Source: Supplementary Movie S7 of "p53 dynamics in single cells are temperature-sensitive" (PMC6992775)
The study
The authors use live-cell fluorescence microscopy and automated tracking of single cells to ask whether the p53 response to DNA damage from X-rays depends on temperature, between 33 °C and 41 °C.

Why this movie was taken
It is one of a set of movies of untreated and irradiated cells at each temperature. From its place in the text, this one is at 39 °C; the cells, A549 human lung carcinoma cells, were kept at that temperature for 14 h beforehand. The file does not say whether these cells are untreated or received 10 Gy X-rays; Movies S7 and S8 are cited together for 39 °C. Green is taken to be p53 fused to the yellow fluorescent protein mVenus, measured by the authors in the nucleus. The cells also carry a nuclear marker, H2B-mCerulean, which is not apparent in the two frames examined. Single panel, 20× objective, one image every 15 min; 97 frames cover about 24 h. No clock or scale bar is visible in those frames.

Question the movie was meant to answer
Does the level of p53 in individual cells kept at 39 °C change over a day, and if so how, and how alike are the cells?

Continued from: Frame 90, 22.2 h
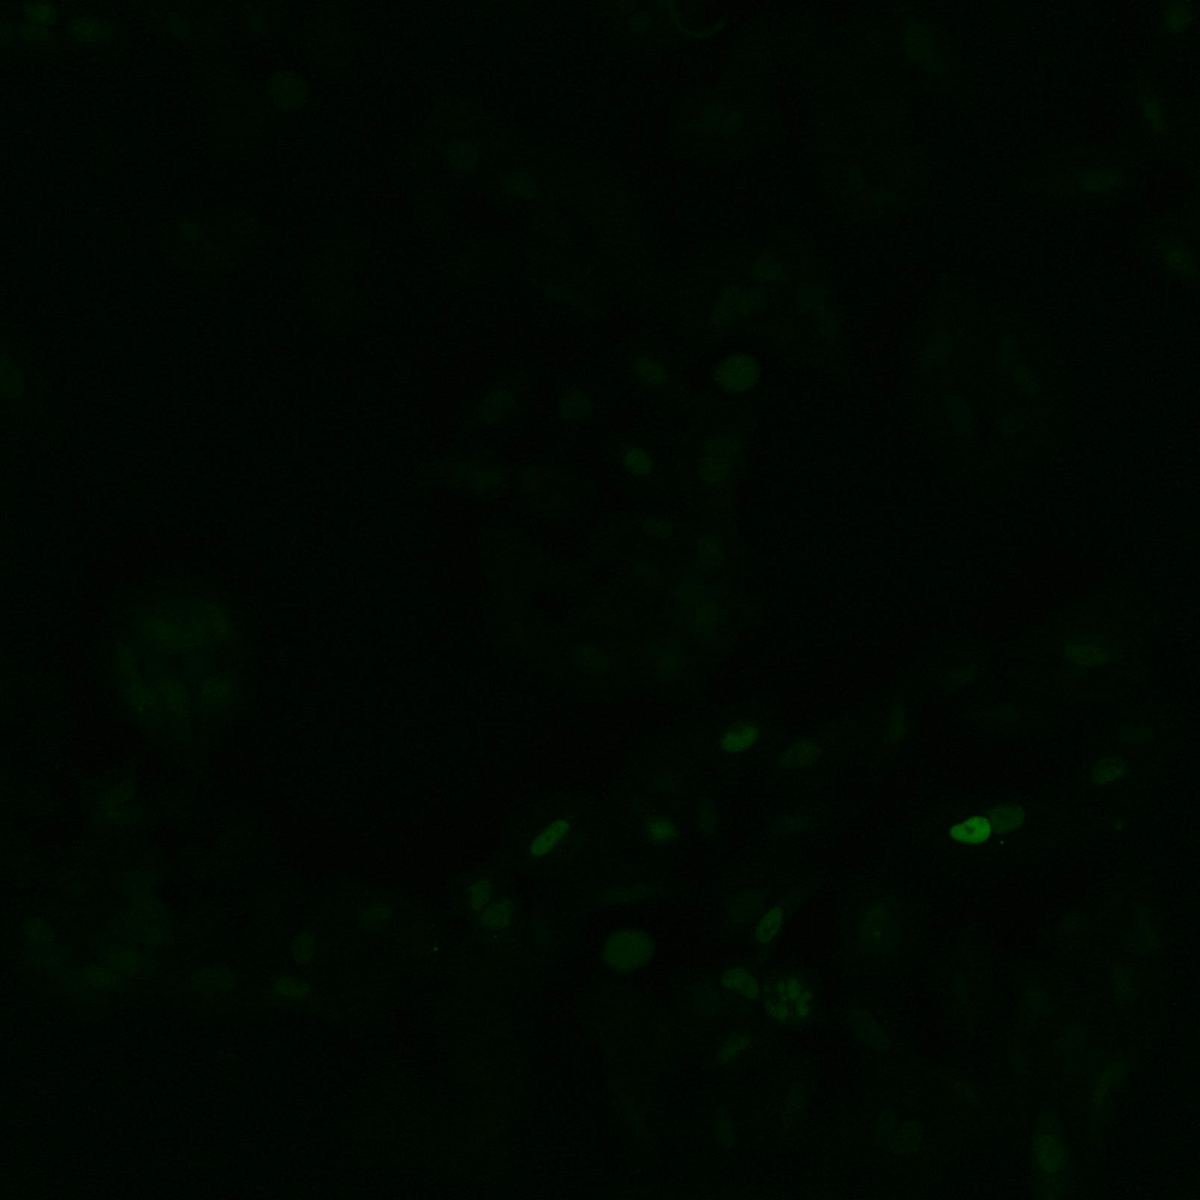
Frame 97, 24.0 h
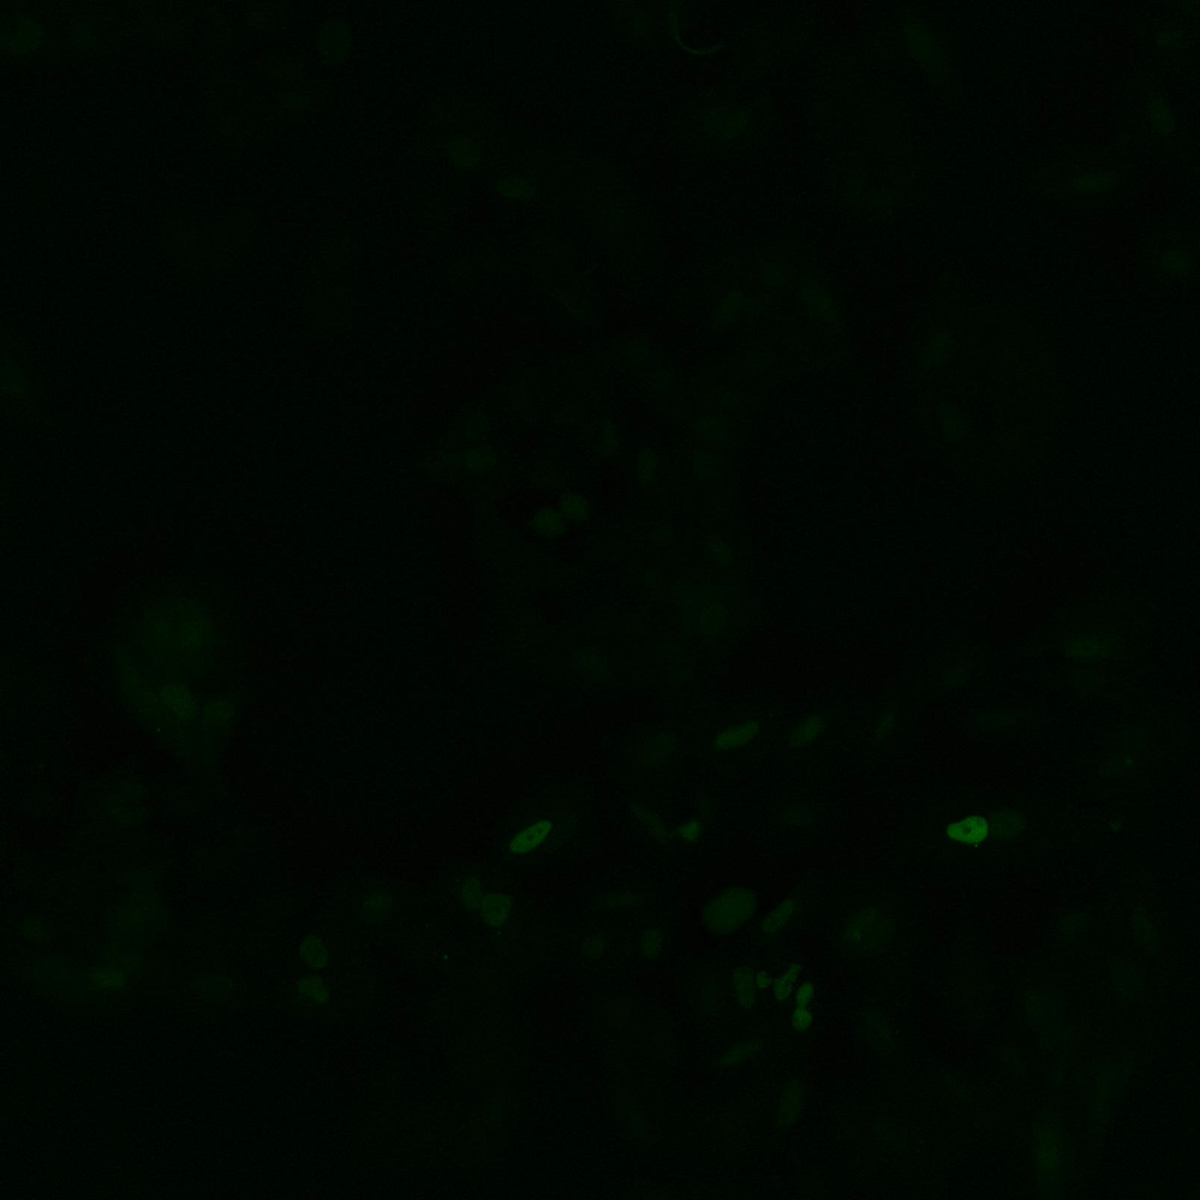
The cells finish the day still dividing, with no shared p53 rise. In the central cluster, rounding passes from cell to cell: several round between 22.2 and 23.8 h, and the last has two daughters by 24.0 h. This again suggests related cells nearly in step. The round cell in the lower crowd splits by 22.5 h, and another swells from 23.8 h. Such late mitotic entry still favours untreated cells.

The freshly fragmented nucleus opens into several separate compact bodies, most evident by 23.0 h, which keep nuclear p53-mVenus to the end. Respreading of a multinucleated cell could move them apart, but delayed cleavage or apoptosis remains possible.

The indented nucleus elongates and dims, and the solitary nucleus ends its sixth pulse by about 22.8 h. The elongated nucleus at the left margin, rising since about 17 h, more than triples over that time and is second only to the persistent one. That nucleus stays bright and undivided after about 20 h, probably arrested, while its partner stays dim. Over the day at 39 °C, p53 therefore varies cell by cell in three ways: most nuclei stay low, some pulse once or repeatedly, and a few accumulate p53 for many hours.

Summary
P53 level depends mainly on the balance between steady synthesis and MDM2-driven degradation, which damage kinases can relieve. At 39 °C most A549 nuclei hold p53-mVenus low, while single nuclei escape that control for different lengths of time. Some pulse repeatedly: a solitary nucleus peaks six times, near 2.2, 5.8, 9.8, 13.5, 17.0 and 21.5 h, and one near the top of the lower crowd at about 3, 6.5, 10.2 and 14 h. An elongated crowd nucleus pulses near 2.2 and 7.2 h and then divides at 9.2 h; an oval one pulses near 10 and 15 h and divides by 19.2 h. Others accumulate p53 for long periods. In an adjoining pair, both nuclei brighten from about 3 h, but one fades from 11.0 h while the other stays bright to 24.0 h. A narrow upper nucleus stays high from about 4 to 13 h, and an elongated one at the crowd's left margin rises from about 17 h to be second-brightest at the end.

Meanwhile the cells divide throughout, many passing from rounding to two daughters within about half an hour to an hour. From 18 h two mitoses stall; one ends in two daughters by 20.5 h, the other in a fragmented nucleus by 22.0 h.

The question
Yes, p53 changes over the day, but in individual cells and not in step. The typical nucleus stays low, its signal rising slightly by 6 h and ending a little below its start; some nuclei pulse about every 4 to 5 h, and a few hold p53 for about 7 to 20 h. The frames at 10.2, 12.5 and 18.0 h show the adjoining pair alike, then unequal, and the solitary nucleus high, low, then fading again.

In the companion 39 °C movie (S8), most nuclei brighten together within 2 to 3 h. That shared wave is absent here, which together with frequent mitosis makes this most likely the untreated movie. The movie answers partly: only a few pulsing nuclei were followed, general dimming by 24.0 h could reflect less p53, bleaching or focus, and this movie alone cannot show a temperature effect.

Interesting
First, some nuclei pulse repeatedly with no visible trigger, one with a cycle of nearly 4 h. Spontaneous pulses are known in unstressed cells (PMC3218058), but 4 h is shorter than the roughly 5.5 h usual in mammalian cells (PMC11965341). Heat could speed the feedback, as it shortens NF-κB cycles (PMC9251302), but cell line or chronic damage could also explain it. Tracking untreated cells at each temperature with a 53BP1 reporter would separate these.

Second, neighbouring nuclei diverge: one keeps p53 for about 20 h undivided while its partner fades, whereas cells that pulsed went on to divide. If the pair are sisters, one may have inherited unrepaired damage and arrested. Divergence is certain; kinship and arrest are guesses, since both nuclei are already present at 0.0 h. Lineage tracking with p21 and cell-cycle reporters would test whether p53 duration, rather than its peak, decides arrest.

Third, mitosis becomes error-prone in a few cells late in the movie. One bipolar cleavage at 17.8 h gives a normal-looking and a lobed nucleus; one stalled mitosis gives many nuclear bodies. Multinucleation is likely, apoptosis possible; heat or light exposure may contribute. H2B imaging, a caspase reporter, and comparison with 37 °C and unilluminated controls would separate these.

